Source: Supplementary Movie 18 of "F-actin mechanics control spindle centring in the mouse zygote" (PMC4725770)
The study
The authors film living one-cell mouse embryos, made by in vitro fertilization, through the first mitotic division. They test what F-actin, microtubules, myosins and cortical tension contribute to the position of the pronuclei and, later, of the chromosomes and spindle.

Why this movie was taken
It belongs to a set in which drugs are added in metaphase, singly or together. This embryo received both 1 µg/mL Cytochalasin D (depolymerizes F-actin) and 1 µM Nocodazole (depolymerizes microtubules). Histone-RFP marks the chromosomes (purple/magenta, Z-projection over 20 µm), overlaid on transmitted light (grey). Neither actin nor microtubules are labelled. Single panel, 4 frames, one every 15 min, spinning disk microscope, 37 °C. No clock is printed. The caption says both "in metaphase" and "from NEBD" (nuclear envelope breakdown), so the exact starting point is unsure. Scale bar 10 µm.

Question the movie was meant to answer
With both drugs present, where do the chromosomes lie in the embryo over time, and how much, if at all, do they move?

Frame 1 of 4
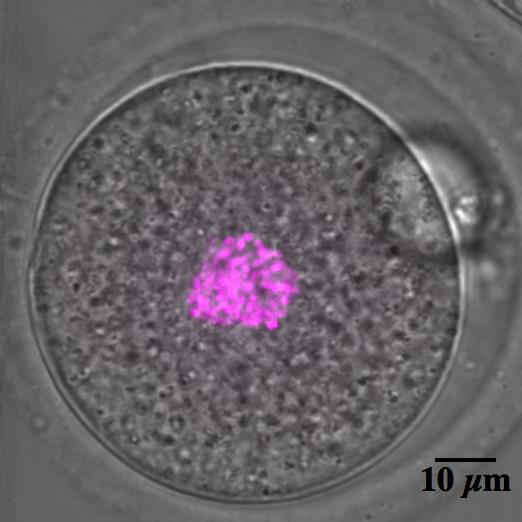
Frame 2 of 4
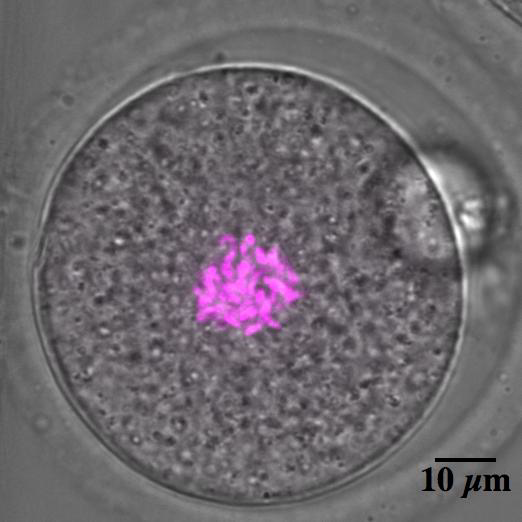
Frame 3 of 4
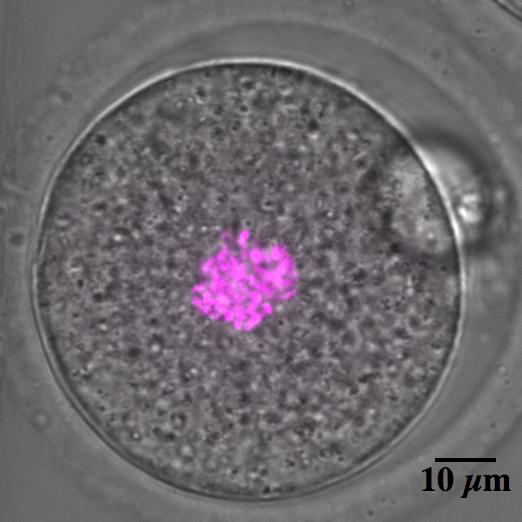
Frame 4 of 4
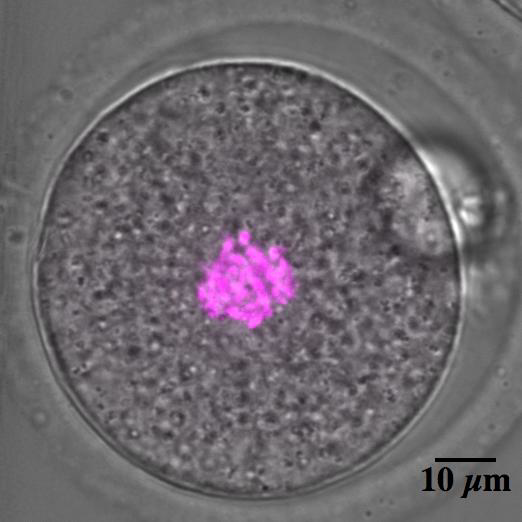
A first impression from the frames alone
Cytoplasm behaves like a gel for 45 min although both actin and microtubules should be gone. Seen: single granules, including a dark one with a bright neighbour and a close bright pair near the polar-body side, hold their places relative to each other within about 0.5 µm in all four frames. Inference: staying within 0.5 µm for 2700 s would need an effective diffusion coefficient of about 0.00002 µm²/s or less. For granules roughly 0.5–1 µm across, that is far slower than in a simple viscous fluid, so they are probably caged rather than just unstirred. A network that neither drug removes could do this, for example egg cytoplasmic lattices, keratin, ER or jammed organelles, or drug-resistant actin. The result would shift the question from what pushes the chromosomes to what solid material holds the cell contents once the motors are off. The notes mention crowding but not this passive caging limit.

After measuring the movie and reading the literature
Cell granules stay put without actin or microtubules
In the one filmed dividing mouse embryo given drugs meant to remove both actin and microtubules, the granules that could be followed (269 of 341) moved a median of only 0.13 micrometres relative to their surroundings in 45 minutes, but the film cannot tell whether an extremely thick liquid or a slowly creeping gel holds them.

The decisive tests could not be run: there is one double-drug embryo, three 15-min intervals, no stain for actin or tubulin and no lattice mutant. What follows separates what is seen from what is guessed.

A cell's interior is normally stirred by motors. In this one zygote, given drugs against both actin and microtubules, that stirring has all but stopped. Granules are recognisable by eye in all four frames. Patch matching confirms it across the cytoplasm: after 45 min the pattern still correlates at 0.90 and all of 442 patches lie within 0.5 µm of the shared motion, against 2% in a flipped frame. Of 341 granule seeds, 269 could be matched throughout; these moved a median of 0.13 µm relative to smooth deformation. The other 72 are unknown. Frames are not repeats and the pattern is not fixed to the optics. The method sees motion where it exists: an untreated pronuclear embryo is scrambled within about 10 s.

Other movies do not show that both drugs are needed. With nocodazole alone, the last three 30-min intervals keep 96-98% of patches in place; with cytochalasin D, one interval of three keeps 93%; in control mitosis, none of three exceeds 44%. Focus, rotation and division confound these single embryos.

The first reader's inference, caging, is weaker. It assumed that a simple viscous fluid would let granules wander further. But the source paper measured 1200 Pa·s in mitosis, and at that value a granule of 0.4 µm radius would wander 0.07 µm in 45 min. Nor is a plateau seen: squared displacement rises 1.7-fold from 15 to 30 min and 3.1-fold to 45 min, with nearly uncorrelated steps at the safest window. Against this, smaller windows show some anticorrelation (-0.19 to -0.26), and part of the growth is collective deformation, not independent diffusion. A creeping gel and a very thick fluid therefore remain unseparated.

A gel is a live option. Oocyte microrheology at 10 Hz gave about 1 Pa·s, which would let granules roam micrometres, so resistance must rise at long times or in mitosis. Zygotes from Uhrf1-null mothers show exaggerated granule movement, so another structure may restrain granules. This movie identifies none.

The paper shows this embryo (Supplementary Fig. 4d) and plots its chromosomes, and already proposes passive holding by high viscosity. Near-immobile droplets in cytochalasin D are known in oocytes. What is left as new is the granule measurement, in one embryo. A decisive test would track inert beads of several sizes at high speed with both drugs, in normal and lattice-deficient zygotes, then stain actin and tubulin.

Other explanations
1) Residual solid network (lattices, keratin, ER, packed organelles) that creeps slowly, about 27%. For: oocyte microrheology gave about 1 Pa·s at 10 Hz in prophase I (PMC7054987), which would allow roughly 2.5 µm rms in 45 min (my arithmetic), far above what is seen; zygotes from Uhrf1-null mothers show 'extraordinarily radical movement of cytoplasmic granules' (PMC10209520; text read, video not seen); part of the residual motion is collective. Against: no plateau; no network is labelled. Three intervals cannot separate a creeping gel from a very viscous fluid. 2) Remaining drug-resistant F-actin or microtubules, about 10%: neither is labelled, so not excluded. Chromosomes stay in a clump without a plate, which fits nocodazole acting; actin loss is unverified. 3) Dead or energy-depleted embryo, about 5%: not excluded by one embryo; the chromosome outline changes between frames, and residuals are slightly higher near the centre (0.43 px, n 20, against 0.25-0.28 elsewhere, frames 3-4), which could equally be chromosome glare. 4) Chance matches, repeated frames or static optics, below 1%: excluded.

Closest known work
Nearest: PMC7054987 (opened by keyword): in mouse prophase I oocytes injected oil droplets diffuse at 0.072 µm²/min but are 'almost immobile' in cytochalasin D. Same: contents stop when the actin drive is lost. Differs: oocyte, actin drug alone, injected droplets. Left as new: endogenous granules, in one mitotic zygote with both drugs, keep neighbour positions to about 0.13 µm for 45 min. PMC4725770 (source, opened): passive viscous holding of chromosomes; no granule tracking found. PMC10209520 (opened by keyword): exaggerated granule motion in maternal Uhrf1-null zygotes with disturbed cytoplasm; no double drug. Abstracts only: PMC2935378 (lattices need PADI6; MATER tested), PMC13728194 (lattice structure), PMC5688094 (Drosophila oocyte active diffusion). Searches 25-27, 29-33, 37, 39 returned no granule tracking in double-drugged mitotic zygotes.

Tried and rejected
Flipped-frame null for chance matches: rejected. The 7-px window is unsafe alone (null pass 36% for one frame; 9 px 21%, 11 px 7%), so I rely on 11 px, which may average over neighbours. Repeated frames and static optics: rejected. Direct nocodazole registration over 150 min failed (NCC 0.59); chained registration gave 0.62 with 29% within 3 px, so loss there is partly registration or focus. Poor cytochalasin and control intervals may be focus, rotation, spindle movement or anaphase, not a clean drug effect. Movie 3 differs in stage as well as drug, so it shows only that the method sees motion. Beads in control mitosis (Movie 19): affine residual 1.92 px in 221 s, about 0.35 µm if the mask is 70 µm wide (assumed, no scale bar); beads are smaller, so a rough comparison. Frame-to-frame bead speeds are inflated by localisation jitter (inference) and not used.

